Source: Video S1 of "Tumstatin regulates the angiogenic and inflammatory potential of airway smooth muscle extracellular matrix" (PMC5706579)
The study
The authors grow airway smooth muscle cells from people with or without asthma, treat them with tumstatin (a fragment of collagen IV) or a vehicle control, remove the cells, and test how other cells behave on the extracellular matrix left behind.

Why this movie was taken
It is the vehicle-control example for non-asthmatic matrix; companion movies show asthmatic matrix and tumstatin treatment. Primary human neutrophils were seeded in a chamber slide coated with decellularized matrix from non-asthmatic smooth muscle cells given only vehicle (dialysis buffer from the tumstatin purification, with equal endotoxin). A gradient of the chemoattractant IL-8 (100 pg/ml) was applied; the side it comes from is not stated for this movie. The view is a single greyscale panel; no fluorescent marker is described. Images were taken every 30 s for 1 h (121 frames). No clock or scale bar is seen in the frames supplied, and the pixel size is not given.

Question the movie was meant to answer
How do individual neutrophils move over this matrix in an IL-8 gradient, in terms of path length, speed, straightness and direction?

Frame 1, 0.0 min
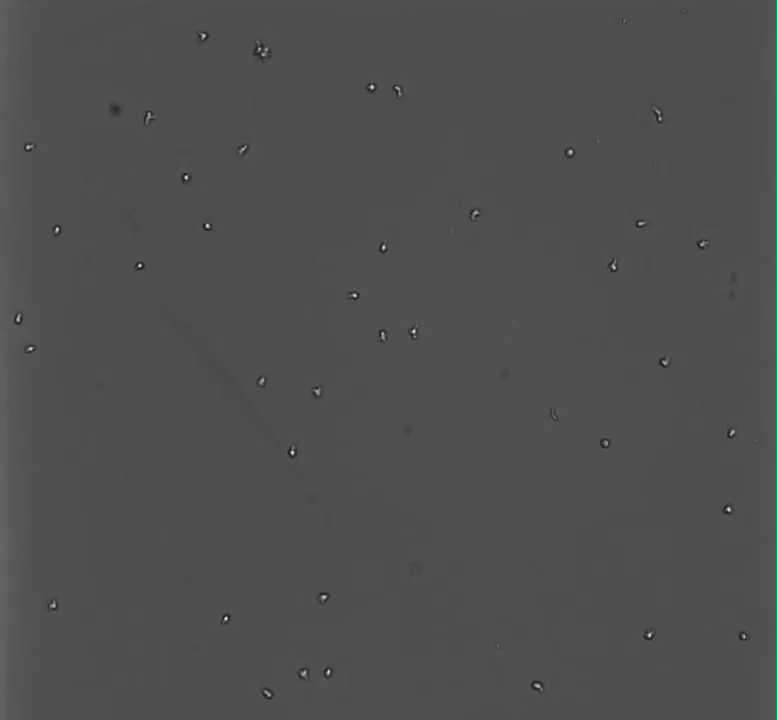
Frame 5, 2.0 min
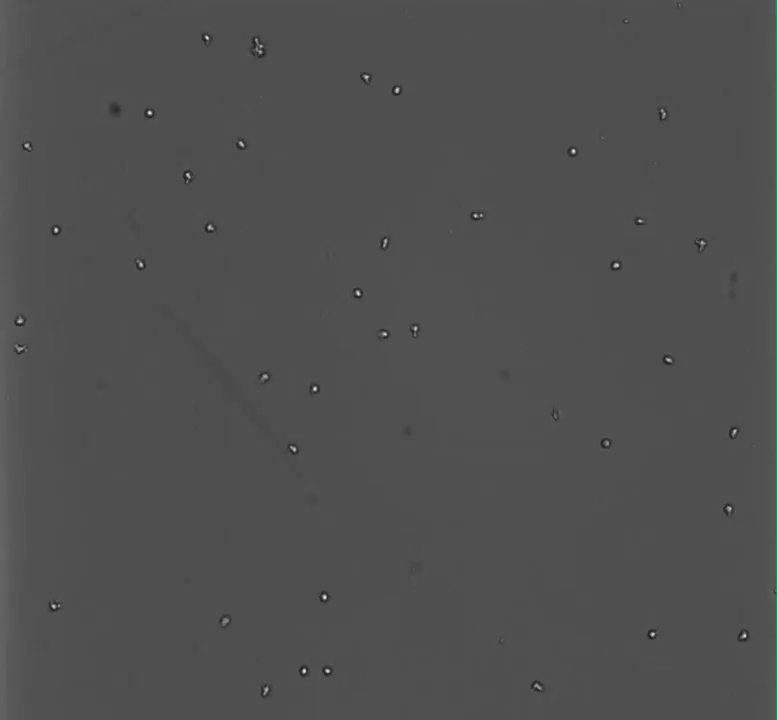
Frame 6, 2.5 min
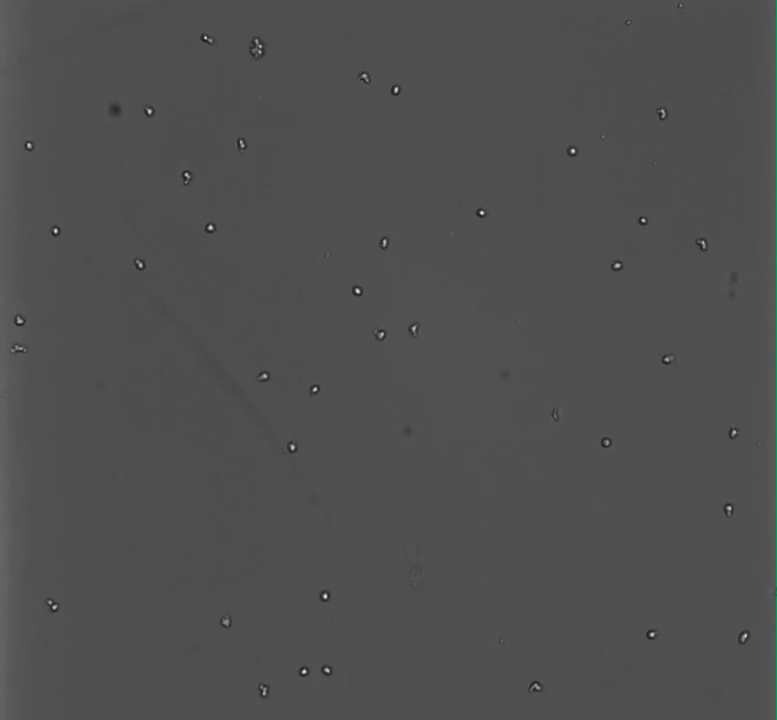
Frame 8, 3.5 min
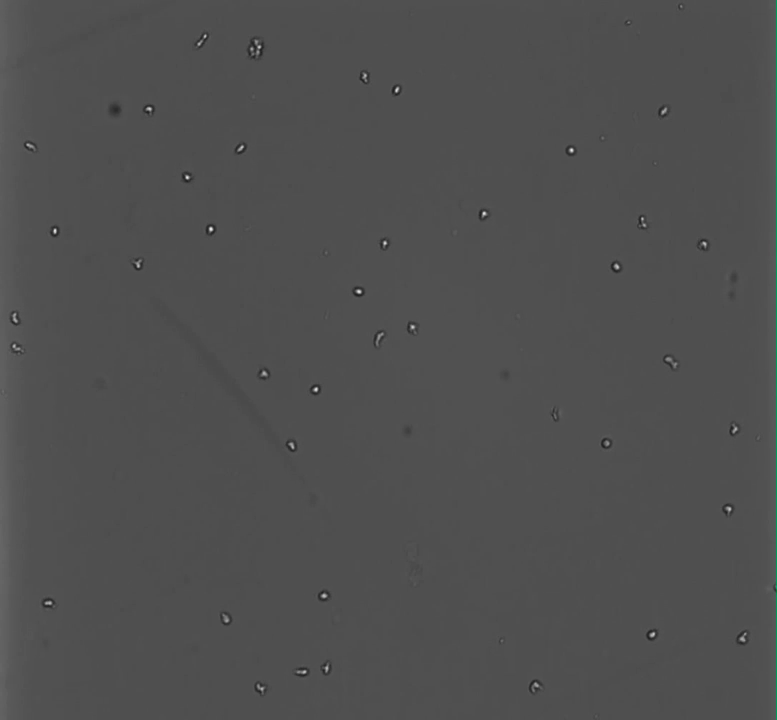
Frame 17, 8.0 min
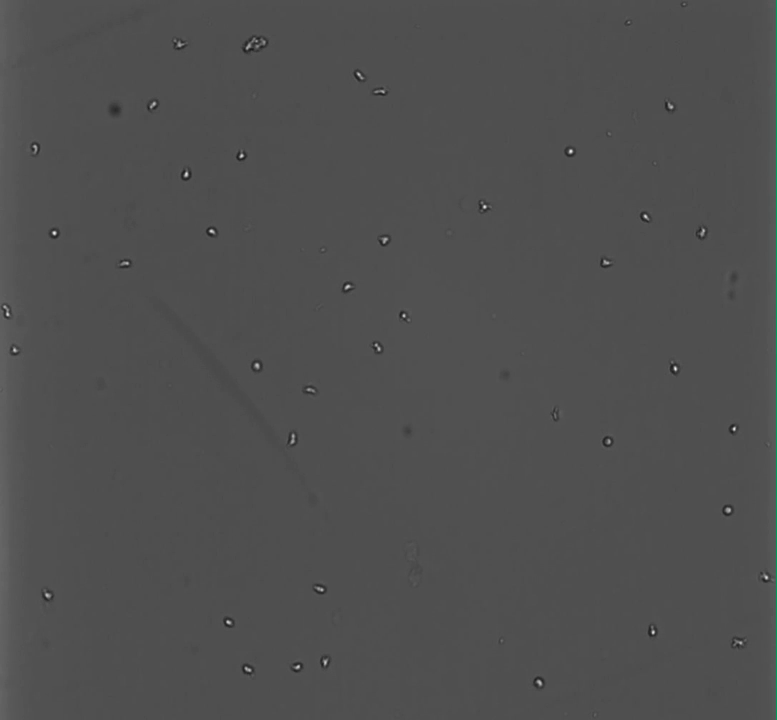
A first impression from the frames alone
A tiny particle travels steadily right, against the cells' leftward lean. A speck much smaller than a neutrophil moves right with little backtracking, by roughly eight round-cell diameters in the hour, while another speck nearby stays fixed. That excludes stage drift and looks too directional for simple diffusion. Slow fluid flow could carry it; if so, crawling cells on average move against the flow, which could reflect movement toward a source feeding that flow, upstream crawling, or coincidence. Other identities are a platelet, a cell fragment or a particle moved by a solute gradient. The background mentions no flow.

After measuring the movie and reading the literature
Drifting debris spreads outward in neutrophil migration movies
A tiny speck really does drift right for an hour, but other specks in the same movie drift left, so there is no single rightward current for the cells to oppose; in one of three companion movies, and only that one, the neutrophils spread apart in the same pattern as the debris.

Not testable here: beads, focal height, a no-IL-8 or reversed-source movie. The cause of the drift is therefore open.

The speck is real. One object, followed in all 121 frames, moves 98 px right while a similar speck beneath it stays put and the field shifts half a pixel at most. Its steps look like Brownian jitter with a constant push and no memory, so nothing suggests self-propulsion. A third of its steps go backwards.

The suggested contrast, particle right and cells left, fails as evidence of cells moving against a flow. In the same movie fainter specks in the left half travel left, two to three times faster. Most left-half cells (26 of 31 tracks) lean left too. Speck velocity depends on starting position (n=11 segments, p=0.0005; n=8 after cleaning, p=0.009). This is not clean: the faint specks were chosen by eye, an automated pass was not significant (p=0.115), and about the field centre only 5 of 8 cleaned particles go outward.

The companions help. Specks go outward about the field centre in 19 of 21 cases in S2, 9 of 10 in S4 and 6 of 9 in S3. Debris spreading apart along the gradient axis is thus best shown in S2, fair in S4 and weak in S3.

In S2 the neutrophils share the pattern: 17 of 17 moving tracks starting left go left and 10 of 10 starting right go right, centred at x=365 against x=379 for debris. IL-8 was on the left, which alone does not predict the rightward group. But most of these cells visibly crawl, a round cell barely moves beside a faster crawling neighbour, and in the other three movies right-half cells mostly go left (7 of 21, 7 of 30 and 20 of 67 go right). Flow guidance of the S2 cells is a lead, not a result.

Slow liquid motion is the likeliest carrier. The chamber's designers report that bubbles responding to temperature cause flow and that plugs are needed against evaporation; this slide was brought from 37C to room temperature before IL-8 was added. The link is inference. Solute-driven motion or an uneven surface remain possible.

The passages read of paper and appendix mention no particles or flow. Fig 1 and Fig S2 show direction without position in the field, so they neither report nor exclude this.

Verdict: observation confirmed; interpretation only partly supported; a new instance of a known assay problem. Replotting the original tracks against starting position, with beads, would decide whether it matters.

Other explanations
(1) One uniform rightward flow with cells crawling upstream (original reading): ~3%. For: focal speck and D go right. Against: A and B go left in the same movie. (2) Pure diffusion: <1% for the focal speck. (3) Stage drift or zoom: <1%; fixed speck and field. (4) Towing by the neutrophil ahead: ~3%. For: both move right. Against: never nearer than 41 px, step correlations -0.10 and -0.21. (5) Solute-gradient motion: ~12%. For: chamber has different solutions left and right. Against: one left-right gradient should give one direction, and 100 pg/ml IL-8 is dilute (inference). (6) Rolling or settling on an uneven or convex surface: ~12%. For: would give spreading. Against: needs similar relief in four fields (inference); not measured. (7) Self-propelled bacterium: ~2%; no persistence. Platelet, fragment or debris cannot be told apart.
RIVALS FOR THE S2 CELL PATTERN: active crawling outward for another reason, flow guiding crawling cells, or flow carrying them. Most S2 cells are bright, polarised and change shape, i.e. crawl; one round cell starting at x=495 drifts only 0.17 px/frame while a crawling neighbour at x=479 does 1.16. This speaks against simple passive carrying of attached cells.

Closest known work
PMC3118187, passages read: mu-Slide Chemotaxis chamber paper. Same: ibidi slide (exact model not stated in the source); it warns that bubbles changing with temperature induce flow in the observation area and that plugs are needed against evaporation-driven flow. Differs: shown with dye and gradients, not with debris spreading outward, and no link to neutrophil direction. What is left as new: only this instance, i.e. outward-drifting debris in these published movies and its match with cell direction in one of them. PMC3001854, passages read: Insall chamber; sealing against evaporation; no particle field. PMC5706579, source, read as above; does not mention it. Seen only as search openings, not opened: PMC7231302 (flow-free gradient chambers), PMC11505631 (ibidi neutrophil assay), PMC11194826 and PMC9933534 (diffusiophoresis).

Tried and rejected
Unfavourable or failed: (a) first detector masked the focal speck and missed it. (b) Automated main-movie fit not significant: p=0.115, 7 of 12 outward. (c) Time-reversed control failed for paths C (1.05 v 1.30) and E (1.34 v 2.07), dropped in the cleaned fit. (d) Regressing velocity on mean position is biased because mean position includes the displacement; repeated on start position, pattern held. (e) Main-movie cells: weak position slope (0.0008, p=0.038 moving; 0.0007, p=0.065 all) and only 7 of 21 right-half tracks go right; S3 slope -0.0003 (p=0.28), S4 0.0003 (p=0.16). (f) Companion y-slopes not significant. (g) S3 specks 6 of 9 outward, nearly diffusive. (h) The S2 cell count excludes tracks starting on the scratch line, mostly image fragments but possibly some real cells; before that filter and using mean position it was 25 left/5 right and 10 right/0 left. (i) Passive carrying of S2 cells tested by shape: most change shape, and a round cell moves far less than its crawling neighbour. (j) The difference in outward slope between vehicle and tumstatin examples is one movie each and is not claimed. (k) Some thinned specks may be pieces of one particle.

